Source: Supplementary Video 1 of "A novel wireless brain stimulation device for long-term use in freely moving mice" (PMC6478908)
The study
The authors build a small implantable micro-stimulator for chronic deep brain stimulation in mice and adapt it so that the brain around the implanted electrode can be imaged live by two-photon microscopy.

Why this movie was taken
It tests imaging and stimulation together. A Cx3CR1-GFP mouse (GFP under the CX3CR1 promoter; the paper uses it to identify microglia, green) is filmed under anaesthesia, head fixed by a plate, while the electrode is stimulating. Imaging is through a cranial window with a micro-prism that gives a sideways view near the electrode, using a 25X objective. The stimulator's standard setting is about 130 Hz, balanced biphasic pulses, 149 µA. Blood vessels were labelled with a red dye in these experiments, but only green is evident in the frames supplied. Single panel; the clock runs from 00:00 to 24:48, most likely min:s, so about 6 s per frame over 249 frames. No scale bar; the exact site, depth, and time since implantation are not stated for this movie.

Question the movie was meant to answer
Can GFP-labelled microglia be followed live during electrode stimulation, and what, if anything, do they do over the recording?

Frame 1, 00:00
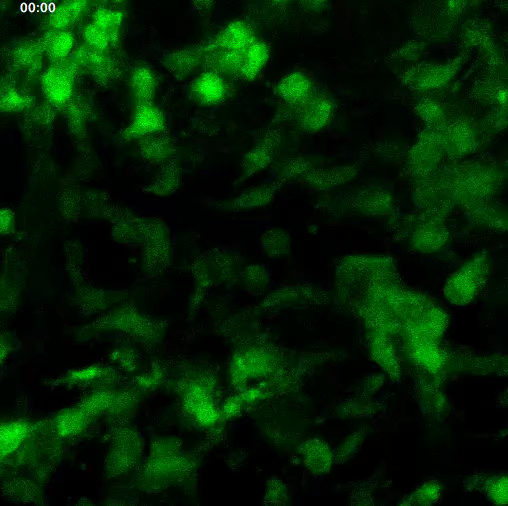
Microglia, the brain's resident immune cells, are being filmed beside a stimulating electrode. In healthy cortex each has a small soma and fine branched processes that continually sample its own territory, contacting synapses and vessels. Injury, released ATP or a foreign body makes them extend processes toward the source, then retract branches, thicken, and sometimes migrate or engulf debris. CX3CR1-driven GFP fills these cells, but it also marks monocyte-derived and border-associated macrophages, so identity here is not certain.

The population already looks reactive. GFP-positive cells are crowded and often touching, with plump, rounded bodies in the upper clusters and elongated or spindle-shaped cells lower down; a few carry short tapered processes, but I see no ramified arbor and no even spacing. Blurred out-of-focus cells could hide thin processes, but would not explain the crowding. This fits a tissue response to the implanted electrode, prism or surgery, probably with some recruited macrophages. Faint cells curve around dark, unlabelled spaces that may be vessels or other tissue; without the vessel dye I cannot tell.

In the close-up, a bright slender cell with a tapered extension lies beside small irregular GFP-positive bodies, good candidates for motility. The movie asks whether such cells move during stimulation; one frame without an unstimulated baseline cannot show that stimulation caused this state.

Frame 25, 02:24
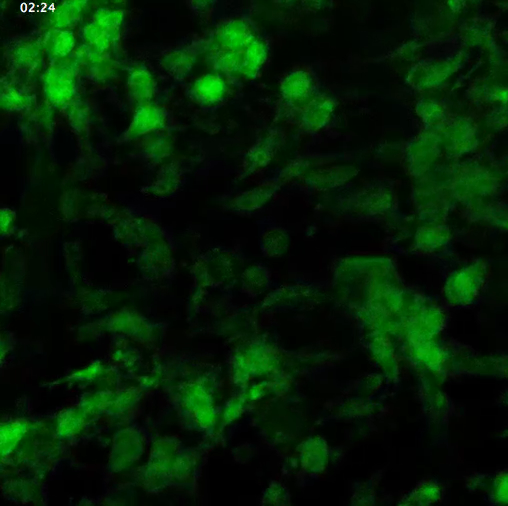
The GFP-positive cells largely hold their positions over these two and a half minutes while a few reshape locally. The plump clusters, the rounded cells and the large sheet-like mass keep their places and neighbours, so there is no mass migration toward or away from the electrode. That fits other in vivo work near a brain lesion, where microglial processes extend at just under 1 µm per minute while cell bodies migrate only a few µm per hour (PMC13476746).

The clearest change is in the small bright bodies between two larger cells in the close-up. The lower body draws out into a tapered shape, roughly doubling its length-to-width ratio, while the one above becomes more compact and bends. This progresses gradually, so it is probably actin-driven protrusion and retraction, although a slight focus change could contribute. I see no engulfment.

Thin tapered ends are clearer now that the image is less grainy, on the spindle-shaped cell at lower left and on cells at upper right. Nothing here links the remodelling to stimulation.

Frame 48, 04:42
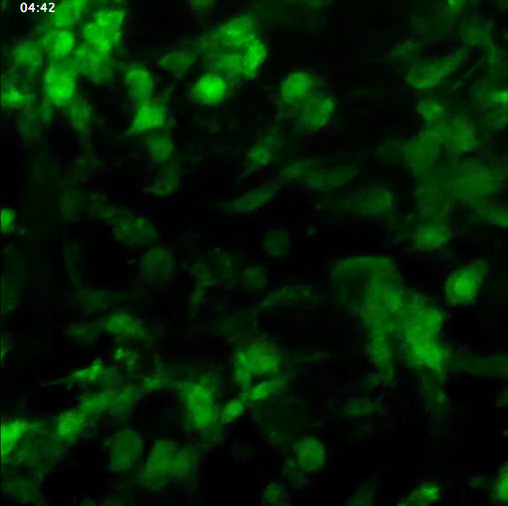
The GFP-positive cells keep remodelling: the clusters and the large sheet-like mass hold their positions, while individual cells change their outlines. The small bright pair has switched shapes. The lower body, tapered at 02:24, is now compact and rounded, and the upper one has drawn out into a spindle pointing away from it. That reversal suggests extension and contraction, probably driven by actin, rather than steady crawling.

At lower left, a dark space opens out beneath the cells and becomes round, nearly two cell bodies across, as a faint strand crossing it fades. It could be a vessel, or a gap left as the surrounding cells draw back. Nearer the centre, a rounded cell close to the lower edge has shifted by about a quarter of its own diameter since the start, while cells around it have not.

Beside the upper clusters, the triangular cell shows a clearer thin process from its upper corner, reaching between its neighbours. Next to the dark space below them, two cells that had formed a nearly continuous band now show a gap, and the lower one looks rounder. Several faint outlines sharpen while background haze falls, so a small depth shift could contribute.

No cell visibly engulfs another, and without a stimulation-off period these changes could equally be ongoing behaviour of implant-reactive cells.

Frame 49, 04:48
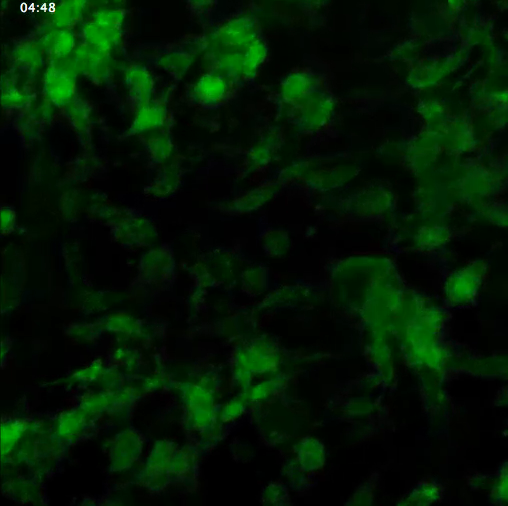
The GFP-positive cells show no clear shape change over these six seconds. The clusters, the sheet-like mass and the small bright pair keep their positions and outlines, with the pair's lower body still compact and its upper body still spindle-shaped. This places the remodelling described earlier on a scale of tens of seconds to minutes, as expected if actin assembly and contraction drive it, and argues against abrupt twitching or displacement of the tissue at this moment.

GFP signal drops by about one sixth across the whole field in this single step. Every region dims in proportion while outlines stay put, so this is most likely a change in detection or recording; loss of GFP or a shift to another depth would not dim all cells alike. It should not be read as a cellular response to a pulse.

The triangular cell's upper process is present in both frames, which supports it being a real extension of that cell, but its crisper look coincides with the dimming and is not evidence of growth. Such a short interval cannot show whether stimulation influences the slower shape changes.

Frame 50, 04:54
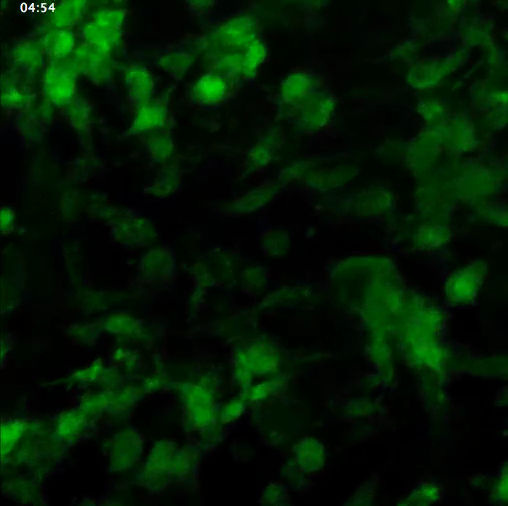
The GFP-positive cells again hold their shape and position over these six seconds. The triangular cell keeps both its thin upper process and its tapered lower corner, the rounded and curved cells below it stay in line, and the small bright pair keeps its compact lower and spindle-shaped upper bodies. Any protrusion or contraction is too small to resolve over one interval, consistent with the slower, minutes-long remodelling seen earlier.

Signal rises by about 4% across the whole field, without matching changes in outline, so it is starting to recover from the step at 04:48. GFP that fills the cytoplasm should not rise across separate cells this quickly through new synthesis, so detection or recording explains this better than a cellular response. The triangular cell's process has not lengthened measurably, so its crisper look at 04:48 was not growth. The steady tissue shows the cells can be followed at this moment, but says nothing about whether stimulation affects them.

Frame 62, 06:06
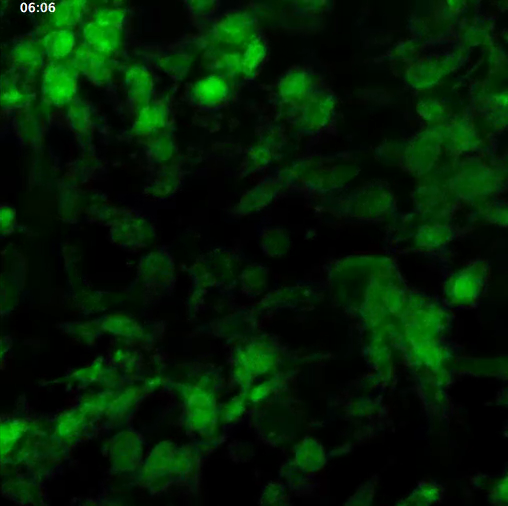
The GFP-positive cells go on remodelling in place, and over these 72 seconds the change is again large enough to see. The slender cell near the centre of the field changes most: its tapered tail shortens and fades toward the body, leaving a more oval outline. The triangular cell becomes blockier as its lower corner draws in gradually, and its upper process thins but still reaches between its neighbours. Such changes probably reflect actomyosin contraction pulling in protrusions, although a tail slipping out of focus would look similar.

The small bright pair changes little: the lower body is barely longer, and the upper one keeps its outward extension beside a slightly tighter core. A cell that shows only its edge at the left border, below the bright rounded one, has drawn back a little since the start.

The clusters and sheet-like mass stay put, with no migration or engulfment visible. The changes show no common direction, and their link to stimulation remains untested.

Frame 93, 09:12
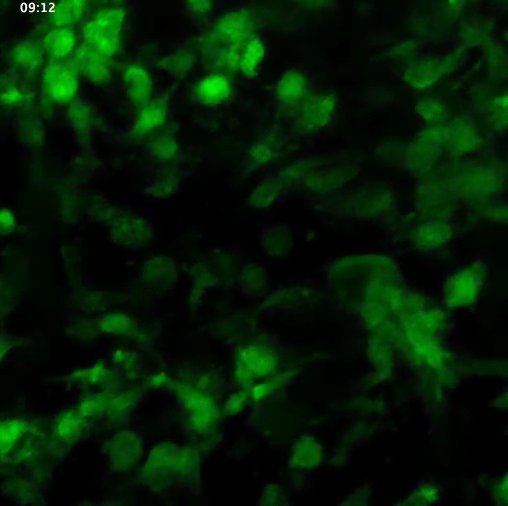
The GFP-positive cells keep reshaping individually over these three minutes, with both extension and withdrawal in the same field. At the left border, a cell that had been only a sliver sends a thin process inward by about half a cell body, with its own body still outside the field. This is probably actin-driven protrusion, as when a cell probes or prepares to move.

The slender cell near the centre steadily draws its free lower end toward the neighbour it touches, by about 0.4 of a cell body, and becomes more compact, probably by actomyosin retraction. Its front overlaps that neighbour, so I cannot tell whether the cell is also beginning to crawl.

In the small bright pair, the upper body fills and lengthens its tapered extension while its partner changes little. The triangular cell reverses its blockiness of 06:06, lengthening obliquely while keeping its upper process. Beside the dark space at lower left, the bright cell thickens into a limb that reaches the top of the space. The spindle-shaped cell at lower left loses its faint trailing side, although a depth shift could contribute there.

Clusters and sheet-like mass hold their places, and no engulfment is visible. These opposing local movements argue against tissue drift; stimulation's role remains untested.

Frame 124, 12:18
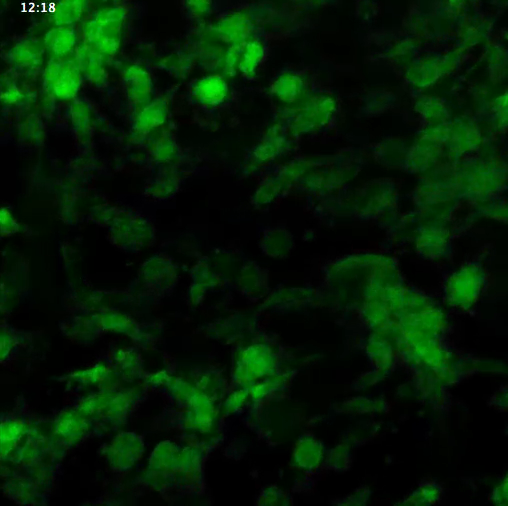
The GFP-positive cells continue to remodel one by one. At the left border, the cell that sent in a thin process now brings its body behind it: its GFP-filled area in view roughly doubles while the tip of the process stays where it was. A process that leads and a body that follows suggest migration or directed spreading, but its rear lies outside the field.

Beneath the upper clusters, beside the dark central space, another cell shows a small ring-like body with a dim centre at 09:12, and by 12:18 it is a longer, brighter spindle lying nearly parallel to the band of cells below. The change builds over about two minutes, so it is probably cytoplasm spreading along an axis by actin-driven protrusion, perhaps guided by a vessel wall or matrix. The cell could also be rising into focus; the dim centre may be a vacuole or nucleus, but engulfment cannot be inferred.

The bright rounded cell higher on the left border becomes triangular with a pointed corner. The angular cell beside the sheet-like mass stays angular, with a ragged lower edge. In the small bright pair, the upper extension shortens slightly and the lower body lengthens. The triangular cell keeps its process. Clusters stay put, with no common direction that would suggest a response to the electrode.

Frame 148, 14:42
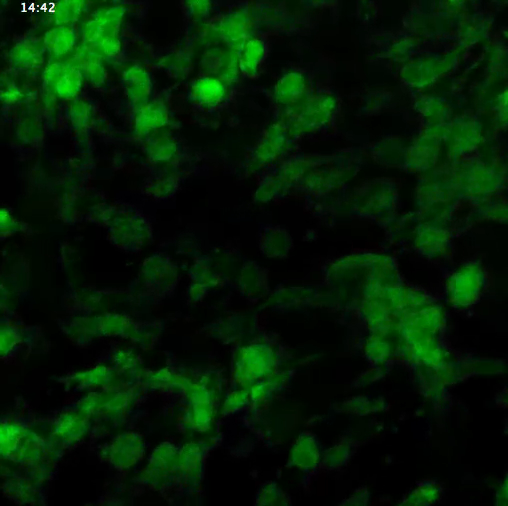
The GFP-positive cells keep remodelling, and several thicken or round up. The cell entering at the left border goes on filling the field, its area growing by more than a third and its tip advancing again, so this has now been progressive movement or spreading in one direction for over eight minutes.

Just above the brightest round cell near the upper clusters, a diffuse cell gradually resolves into a ring around a dim centre. The centre could be a vacuole, a nucleus or an unlabelled object being enclosed. Since no uptake is visible and a small depth shift could expose such a ring, I would not call it phagocytosis.

The spindle beside the dark central space broadens, so its earlier lengthening has not reversed. The triangular cell becomes blocky again as its upper process thins. The angular cell beside the sheet-like mass rounds into an oval, and a lobe at the mass's edge rounds up too, probably through cortical actomyosin contraction. At lower left, a cell bends progressively into an arch over a dark space while keeping its contacts, perhaps conforming to a vessel.

In the small bright pair, the upper body's extension thins from its tip. With the clusters still anchored and no direction shared by most cells, these changes remain local, and stimulation's role remains untested.

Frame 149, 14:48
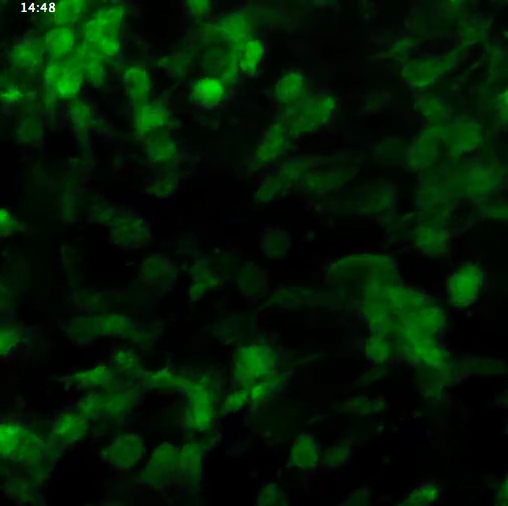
The GFP-positive cells hold their shapes and contacts over these six seconds, so the slow remodelling seen across minutes is again too small to resolve. In the column beneath the upper clusters, the formerly triangular cell stays blocky, the rounded cell below still touches it, and the lowest cell keeps its hooked outline. A faint process still runs from the blocky cell's upper corner toward its neighbours.

Signal falls by about 15% across the whole field in this one step, in proportion everywhere and without displacement. The same kind of drop occurred at 04:48, exactly ten minutes earlier. That regular, uniform dimming points to detection or recording, since separate cells would not lose GFP together in six seconds. The ring above the brightest round cell persists and looks slightly less distinct, but the field-wide dimming explains this better than closure of a vacuole or progress of engulfment.

No cell retracts or moves abruptly at this moment, but with no stimulation-off comparison, this steadiness cannot show whether stimulation affects the slower remodelling.

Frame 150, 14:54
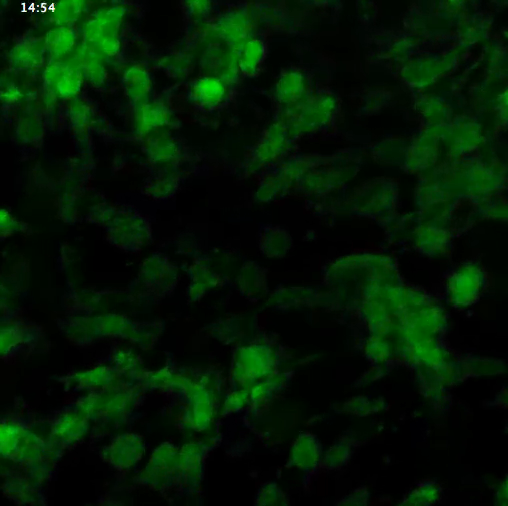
[clock 14:54] The GFP-positive cells show no resolvable shape change over these six seconds. In the column beneath the upper clusters, the blocky cell keeps its thin upper process. The rounded cell below it still has a dimmer upper part where the two meet, and the lowest cell stays hooked. That dim region persists from 14:48, so it is probably a real feature, such as a nucleus, a vacuole or an overlapping edge. GFP alone cannot tell these apart.

The ring above the brightest round cell is fainter again, while its bright neighbour holds its outline. Because its rim loses contrast without visibly closing inward, a slight depth shift still explains this better than contraction or completed uptake, and the ring remains weak evidence for phagocytosis.

The cells' steady contacts again place the remodelling on a scale of minutes; they do not show whether stimulation influences it.

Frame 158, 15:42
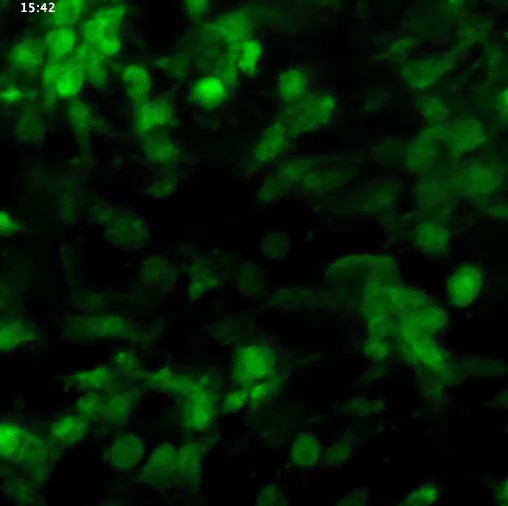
The GFP-positive cells mostly hold their places over these 48 seconds, with small, local reshaping. The exception is the cell entering at the left border, which sharpens into a point and pushes it further into the field while the body behind it broadens. Its front has come in by about one cell body since 06:06. If the soma is about 10 µm wide, that is roughly 1 µm per minute, the pace of microglial process extension and far above the few µm per hour reported for migrating microglial bodies (PMC13476746), so it is probably spreading, or is a faster macrophage.

In the column beneath the upper clusters, the blocky cell keeps its thin upper process. The dim upper part of the rounded cell below also persists, which favours a stable feature such as a nucleus or overlapping edge over a passing event. Near the lower edge, an angular cell becomes rounder. Such separate changes suggest local cortical contraction and protrusion, probably driven by actin, though slight refocusing could contribute.

Left of the dark central space, a dim oval cell keeps a speckled interior. The bright specks may be autofluorescent lysosomes or cytoplasm between unlabelled vacuoles, as in debris-laden macrophages, but no uptake is visible. The ring above the brightest round cell remains faint and does not visibly close. The clusters and small bright pair change little, and nothing ties this remodelling to stimulation.

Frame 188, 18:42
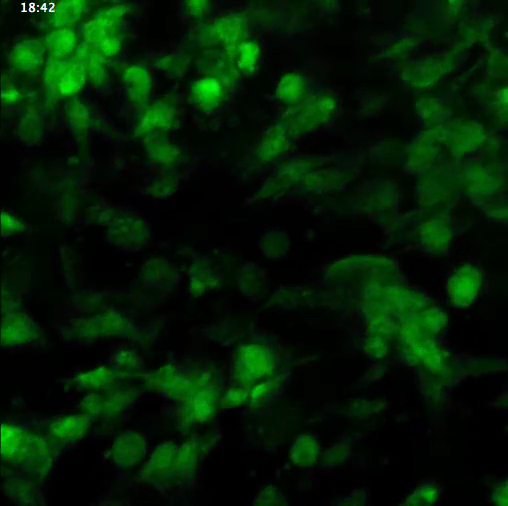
The GFP-positive cells keep remodelling, most clearly around the dark space at lower left. The arched cell there thickens and loses its smooth curve, while a thin strand between its shoulder and the neighbouring spindle-shaped cell gradually becomes more distinct. The strand may be a process left taut as cytoplasm moves into the body, or a new contact; GFP cannot show whether the membranes join. This change weakens my suggestion that the arch was simply conforming to a vessel. Above it, a flat, elongated cell bulges upward into a peaked shape, probably through local actin-driven protrusion.

At the lower-left corner, a curved rim extending from a bright cell grows about half again as bright around a dimmer interior. It could be a cell cupping its neighbour or two overlapping cells; uptake is not shown. The cell that entered at the left border stops advancing and thickens into a triangle.

In the band beside the dark central space, the slender cell that drew in its tail earlier sends its blunt end out again into a point, perhaps a leading process, although its body does not follow. The spindle above it instead loses its pointed end. The blocky cell in the column regains a pointed lower corner.

Since the clusters and sheet-like mass stay put, whole-tissue shift explains these separate changes poorly, though refocusing could sharpen the thin strand. No shared direction or link to stimulation emerges.

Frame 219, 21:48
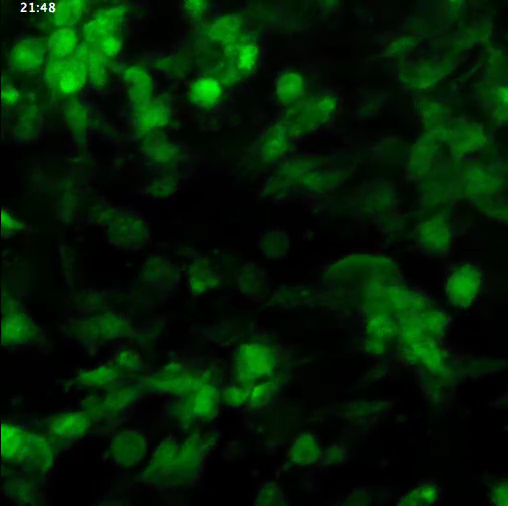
The GFP-positive cells keep probing and withdrawing, and some extensions seen at 18:42 have now been pulled back. In the column beneath the upper clusters, the blocky cell gradually loses its pointed lower corner and closes up against the hooked cell above it, probably by actomyosin contraction. The rounded cell below keeps its dim upper part, now a more clearly outlined oval, which looks like a lasting compartment or an overlapping cell rather than uptake in progress.

In the band beside the dark central space, the slender cell's point lengthens until about 20:18 and then draws back, so it was probably a transient, probing protrusion rather than a leading process for crawling. In the small bright pair, the lower body becomes rounder while the upper one keeps its short extension. At lower left, the arch's raised shoulder flattens into an elongated band. A cell pair near the lower edge instead sprouts short finger-like projections.

The cell that entered at the left border has stopped advancing and rounds into a plump body with a tapered edge. At the lower-left corner, the bright rim stays curved around its dimmer interior without closing further that I can see.

Opposite changes among largely anchored cells argue against drift alone, though refocusing may hide thin tips. Stimulation's role remains untested.

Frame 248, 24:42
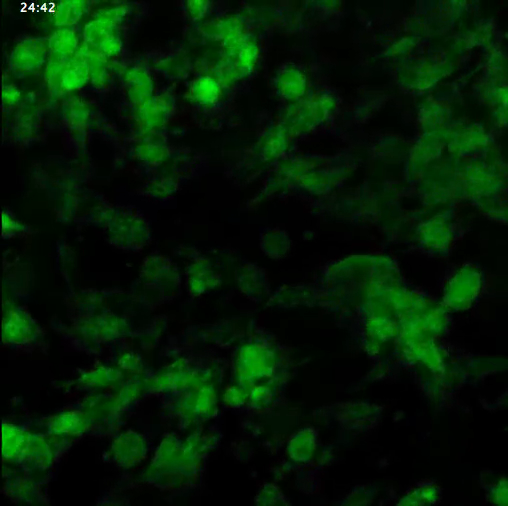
The GFP-positive cells end the recording still remodelling. The angular cell beside the sheet-like mass, rounded three minutes ago, stretches gradually into an oval, its tapered end reaching the mass's edge, probably by actin-driven protrusion; GFP cannot show whether their membranes touch. In the band bordering the dark central space, the slender cell again extends a thin tip into that space, so its withdrawal at 21:48 was not lasting.

In the column, the blocky cell sends out a fine process, which becomes less distinct by the end. The rounded cell below gathers its bright cytoplasm into a compact oval, while its dim upper part loses about a fifth of its signal but keeps its outline. That still fits a lasting compartment or an overlapping cell, with some cytoplasm moving into the bright part. The brightest round cell develops a ragged edge, perhaps from new short protrusions.

The lower body of the small bright pair stays rounded. A rounded cell near the lower edge becomes drop-shaped and shifts a little further; since the start its body has moved by just over half its own diameter, while nearby dim cells have stayed put. The clusters stay anchored, so these cells can be followed during stimulation, but without a stimulation-off period its effect remains unknown.

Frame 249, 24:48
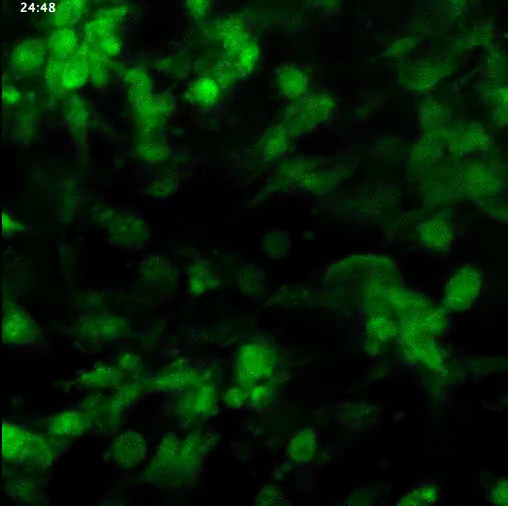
The GFP-positive cells hold their shapes and contacts over this last six-second step, so their remodelling remains a process of minutes. In the column, the blocky cell keeps its fine process, and the dim rounded part persists between it and the compact oval below.

The brightest round cell shows a clearer small lobe on the side facing the column. It was already faintly present, and the whole image is grainier now, as in the first frame, so this is weak evidence for new protrusion, and some of the raggedness I noted may be noise.

Over nearly 25 minutes, the cells reshaped individually and often reversibly while the clusters stayed anchored; one cell at the left border advanced inward by about a cell body and then stopped, and one rounded cell near the lower edge shifted by about half its diameter. This shows that live tracking works beside the electrode during stimulation, but not that stimulation drives the behaviour; a chronic reaction to the implant could equally explain it.

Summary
Microglia normally survey brain tissue with fine, motile processes, and reactive cells retract branches, thicken and cluster. Here CX3CR1-GFP cells beside the electrode already look reactive at 00:00: crowded, plump or spindle-shaped, with only a few short processes. Some may be recruited macrophages.

Over nearly 25 minutes most cell bodies and clusters keep their places while individual cells reshape over minutes, probably through actin protrusion and actomyosin contraction. By 04:42 a dark space at lower left has rounded out and a band near another dark space has split into two cells, though refocusing may contribute. The slender central cell retracts its tail by 09:12, extends a point by 18:42, withdraws it by 21:48 and extends again by 24:42; a neighbour turns from a ring-like body into a spindle by 12:18. Two cells do move: one at the left border recedes until 06:06, then advances by about a cell body until 15:42 and stops, and a rounded cell near the lower edge shifts by just over half its diameter. Six-second steps show little shape change, and no engulfment is demonstrated. Whole-field signal drops of about one sixth at 04:48 and 14:48, exactly ten minutes apart, are most likely from detection or recording.

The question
The movie answers this partly. It clearly shows that GFP-positive cells can be followed during stimulation: the upper clusters, sheet-like mass and small bright pair remain recognisable from 00:00 to 24:48. It also shows what the cells do: they remodel individually and often reversibly, without mass migration. The field stays registered while neighbouring cells change in opposite ways, so tissue drift is a poor explanation. It does not show that stimulation causes this, because there is no stimulation-off period, visible electrode reference or marked pulse onset. In another study, implantation alone raised microglial motility over days, and one hour of 10 Hz stimulation raised process motility without overt shape activation (PMC12947303), so either cause is possible. GFP alone also cannot separate microglia from macrophages.

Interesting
The left-border cell sends in a thin process first (by 09:12), then its body (12:18, 14:42), and stops after 15:42. If a soma is about 10 µm, its front advanced at roughly 1 µm per minute, like microglial processes and far faster than the few µm per hour of migrating microglial bodies near a lesion (PMC13476746). It may be spreading, or a fast macrophage; I am confident of the advance, not of the cause. A wider field with a nuclear label would separate the two.

The lower body of the small bright pair lengthens, compacts, lengthens again and rounds up (02:24, 04:42, 12:18, 21:48), while the upper body's extension grows and shrinks once (longest from 09:12 to 10:42, short by 15:42). The two may be anchored cells probing their surroundings, or lobes of one cell. Z-stacks with a membrane label, with stimulation on and off, would test this.

At the lower-left corner, a bright cell's rim brightens and curves around a dimmer interior (15:42, 18:42, 21:48). It may be cupping a neighbour, or two cells may overlap; this is only a guess. Nearby in interest, a dim round cell near the centre and the speckled oval barely change from 04:54 to 24:48 and may be debris-laden macrophages, dying cells or a less motile state. TMEM119 or P2RY12 staining, a lysosomal marker and a death dye would help.

